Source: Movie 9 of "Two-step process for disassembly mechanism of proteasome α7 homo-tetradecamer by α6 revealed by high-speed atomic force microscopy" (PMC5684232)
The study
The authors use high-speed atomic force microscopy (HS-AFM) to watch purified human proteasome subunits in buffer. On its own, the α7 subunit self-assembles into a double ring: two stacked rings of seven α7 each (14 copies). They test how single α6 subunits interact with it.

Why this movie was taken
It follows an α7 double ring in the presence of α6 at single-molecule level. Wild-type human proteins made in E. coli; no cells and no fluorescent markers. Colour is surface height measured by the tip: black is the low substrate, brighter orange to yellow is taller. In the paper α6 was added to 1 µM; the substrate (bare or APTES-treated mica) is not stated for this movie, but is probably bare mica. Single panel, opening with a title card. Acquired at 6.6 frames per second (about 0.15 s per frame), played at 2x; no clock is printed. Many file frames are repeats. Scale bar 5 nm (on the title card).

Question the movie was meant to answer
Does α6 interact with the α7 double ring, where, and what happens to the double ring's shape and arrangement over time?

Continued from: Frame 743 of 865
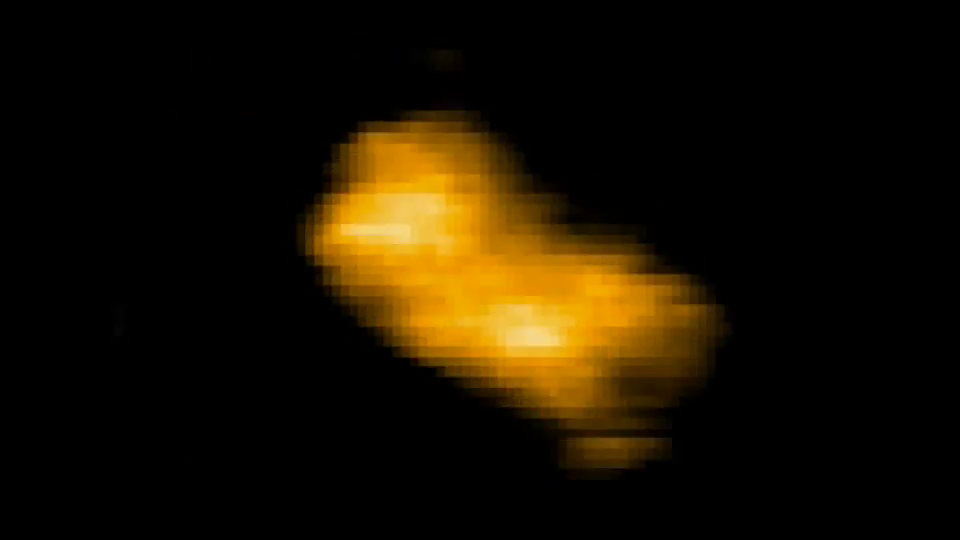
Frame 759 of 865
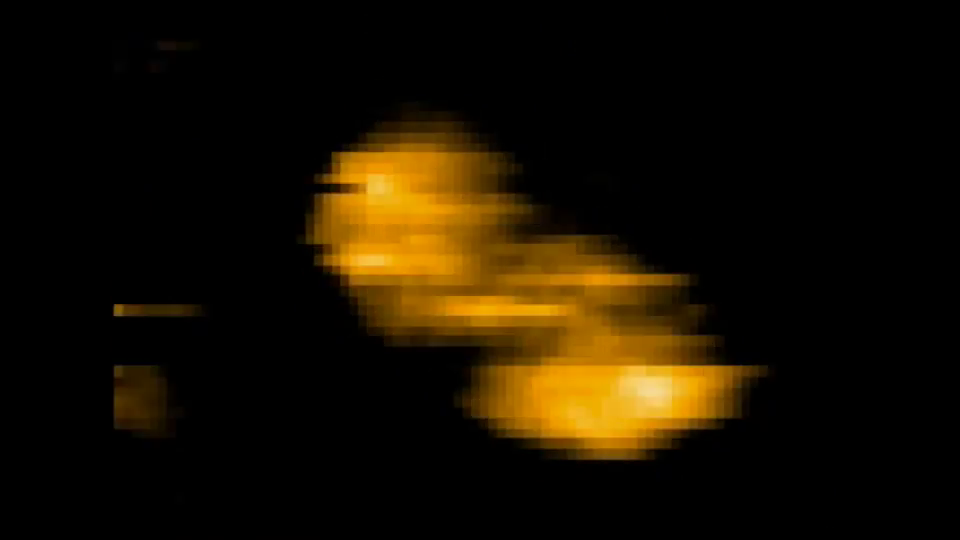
The α7 assembly has again separated into two distinct lobes, and after about a second its halves are still linked, now through a streaky, unstable middle. Within one scan both tall peaks dropped and the low end piece disappeared, so the peaks are weak evidence for bound α6, and the piece did not mark lasting α7 loss.

One half then jumped in height across most of its width, partway through a scan, and sank again by the next. A ring tipping upward explains so broad a rise more easily than one added α6. A low cleft persisted through the following views, still floored by protein, as expected for rings hinging at a loosened interface. The middle never once stood as tall as the halves, so the bridge that was common earlier is now missing.

Now the same half appears shifted outward and flattened, with a tall peak, while protein at the interface breaks into streaks. This could be a ring pulling away or α7 contacts loosening, perhaps with mobile α6 there. However, distant material appears in the same scan lines, so a tip disturbance may contribute; separation is not shown.

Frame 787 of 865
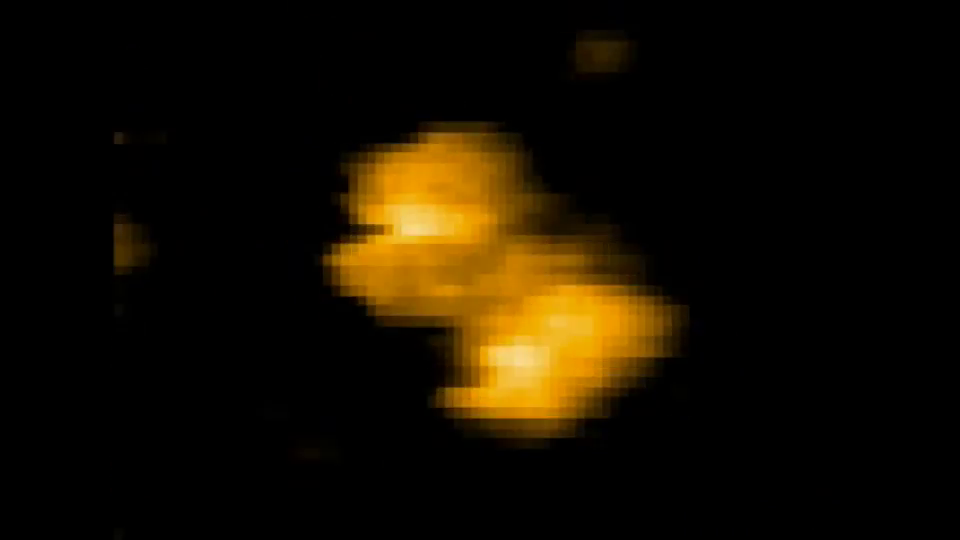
The α7 assembly has recovered from the streaky state without breaking. Within one scan the displaced half moved back beside its partner and regained a compact shape, so its outward shift was a brief excursion or tip disturbance, not a ring pulling away.

Over the next second or so the interface went through another cycle: protein filled the waist and one flank, a single-line spike crossed it, and then both flanks notched again, leaving the halves joined by lower protein. Rings hinging at a loosened but unbroken interface still fit.

The half that recovered now carries a tall ridge running roughly parallel to the interface, as expected for a ring on edge. One end of this ridge has stayed high and grown taller over the last three scans. That persistence makes it a better α6 candidate than the earlier flashes, though a tilted α7 could look the same. The other half has just notched at its outer flank beside a tall peak, perhaps from loosening α7 contacts, but this sharp split is seen in only one scan. No subunit is seen leaving.

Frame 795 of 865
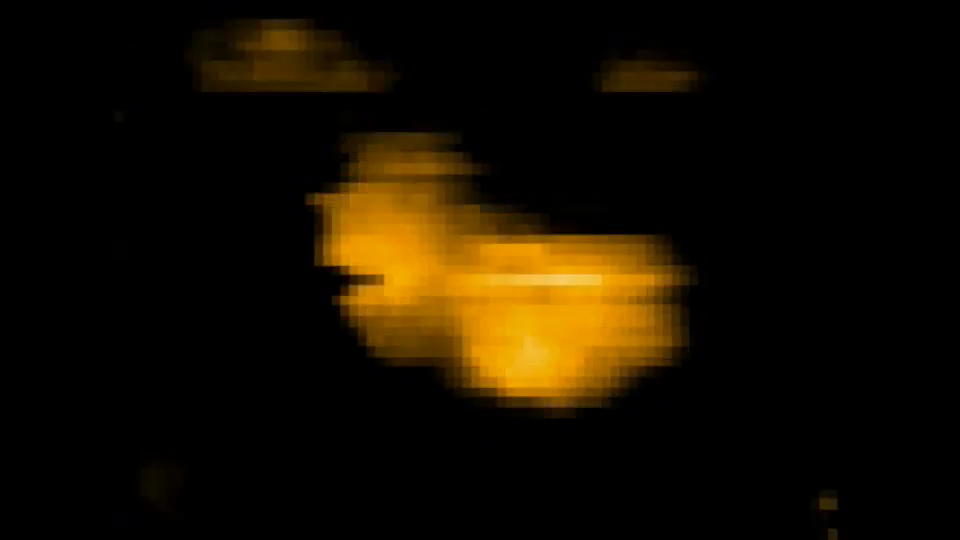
The two halves of the α7 assembly have changed in opposite ways within about half a second, while staying joined. The half with the split flank first sealed it, and a tall ridge then spread from its peak toward the interface. That height collapsed over the next scans, leaving this half lower, with a ragged outer end and a notch again. Meanwhile protein filled the recessed flank beside the partner, first low, then tall, making that half broad and rounded. One ring sinking as the other tips toward face-on would explain both, as would α6 or loosened α7 moving into the flank. The filled region starts abruptly along a scan line, so the particle probably moved mid-scan.

The high ridge end I favoured as α6 sank, returned and sank again, so it is now weak evidence for stable binding. A large low patch has appeared beyond the sunken half, possibly released α7 or adsorbed α6. However, it ends at the same scan line as the neighbouring patch, so a tip disturbance is likely and release is not shown.

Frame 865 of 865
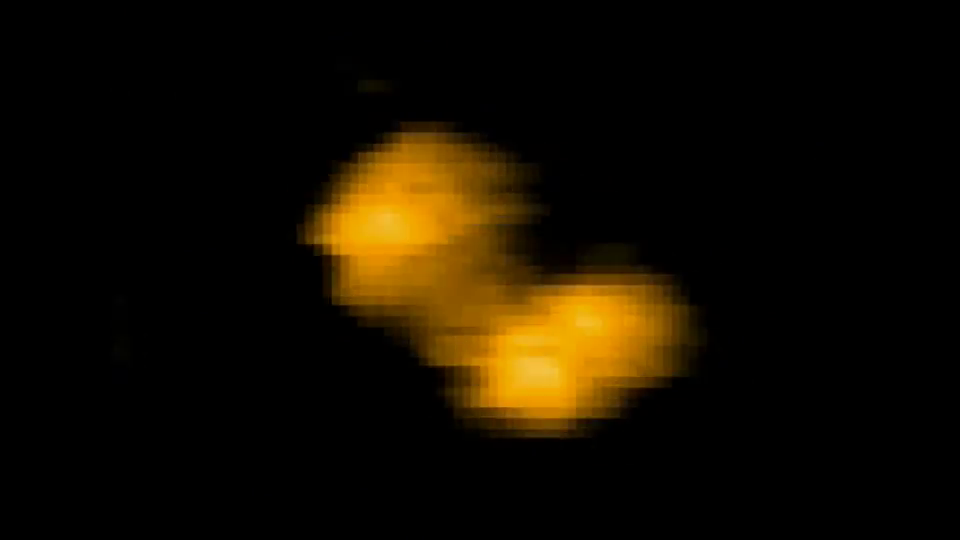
The α7 assembly ends the movie held open at its interface but not split. The sunken half soon regained its height and the large patch beyond it vanished, so that patch was not lasting α7 release. The halves then stood apart with a low middle for about 4 s without a break, the longest open state of the movie, apart from thin strips briefly bridging one flank.

Late on, protein filled that flank and made the body compact, with a small separate peak beside the interface. It is compact, spans several scan lines and lacks obvious streaking, so it is a credible α6 visit, though a tilted α7 could look alike. It is gone in the last view, where the flank has emptied and a low neck joins the halves.

The high end of one half's ridge recurs in most views, more steadily than I allowed, but a fixed ring edge explains it as well as bound α6.

Overall, single openings reverse, but the balance has shifted for good within the recording. Protein once filled the interface in about half the scans; in the last 12 s or so it almost never does, and the lobe centres have gone from about 10 to nearly 12 nm apart. This fits α6 lodging in the cleft and loosening the rings, but α6 is never identified. Companion recordings whose titles name only α7 show rings wobbling and even parting for about a second before rejoining, so the loosening cannot be assigned to α6 from this particle alone. Complete disassembly is not seen.

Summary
Α7, normally one subunit of the proteasome's α ring, assembles alone into two stacked seven-membered rings. Here the particle looks like a double ring lying on its side, with a ring–ring interface that α6 could reach. Each scan takes about 0.15 s and fills just over two file frames, so the recording lasts close to a minute.

The movie has two phases. Up to about frame 567 the assembly flexes, and its interface alternates between a groove and a tall bridge. From frame 111 on, protein fills the middle to at least the height of the lower half in about half the scans. Most fillings last one to six scans, but some last longer: about 1.2 s at 223–239 and two stretches of about 1.8 s between 427 and 479. A cleft opens at 481–485 and closes again within about 0.3 s of its clearest view at 483. From about 569 the bridge is mostly gone. The halves slide sideways by about 2 nm (613–617 and again for about 2 s), stand clearly apart from about 663, and after 695 are almost never bridged. Brief fillings, tilts and streaks continue, and one 4 s opening (801–855) is the longest of all. At frame 865 two lobes remain joined by a low neck. Single openings reverse, but the shift toward the open state does not.

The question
The movie answers partly. The best candidate α6 site is the ring–ring interface, where tall protein resided repeatedly, sometimes for over a second. The trailing peak at 435 is doubtful because a separate patch brightened in the same scan lines; the compact peak at 437, the long bridges, and the brief ones at 607, 623 and 853 are more credible. None distinguishes α6 from tilted α7, and no α6 is seen arriving.

The shape change is clearer. The middle falls to roughly 60% of its former displayed brightness, used here as an uncalibrated guide to height, while the two halves lose much less. The lobe centres move from about 10 nm apart in early open states to nearly 12 nm. Full ring separation or lasting α7 loss is not seen, so the title card's disassembly is visible only as a lasting opening.

Other evidence helps with cause. In a companion movie titled as α6 binding in the cleft, a V-shaped cleft is briefly occupied; a cross-linked double ring stays compact with no cleft. Movies whose titles name only α7 show wobbling, and even complete parting and rejoining within about a second, and cryo-EM of α7 alone finds offset and hinged-open double rings (PMC8123668). Opening therefore seems to be intrinsic, and α6 may exploit or prolong it. In solution, α6 forms complexes with fourteen α7, then 1:7 complexes with single rings; AFM work by the same group describes cracking at the interface, then α6 in the ring's pore (PMC6539845). This particle fits the first step only, and shows no α6 in a pore.

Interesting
1. The bridge is lost before the rings settle apart. If the bridge is α6, it may act as a wedge: it holds inter-ring contacts broken while present, and leaves a loosened joint. Confidence is low, because the bridge could equally be closed rings. Tagged α6, or the fraction of time open against α6 dose and tip force, would test this.

2. Opening looks lopsided: one flank often stays bridged while the other empties (737, 741). A few surviving α7–α7 contacts could act as a hinge, as in the open cryo-EM form, which is held at one edge. Confidence is moderate, because scanning can distort one flank. Rotating the scan direction or cross-linking the rings at one edge would test this.

3. In several of the last views, one half carries two peaks roughly 3.5–4.5 nm apart, near the expected spacing of neighbouring α subunits. They could be adjacent α7 subunits in an edge-on ring, or α7 with bound α6. Confidence is low, since paired peaks merged and re-formed earlier. α6 carrying a bulky tag, or simulated AFM images of tilted rings, could separate these.

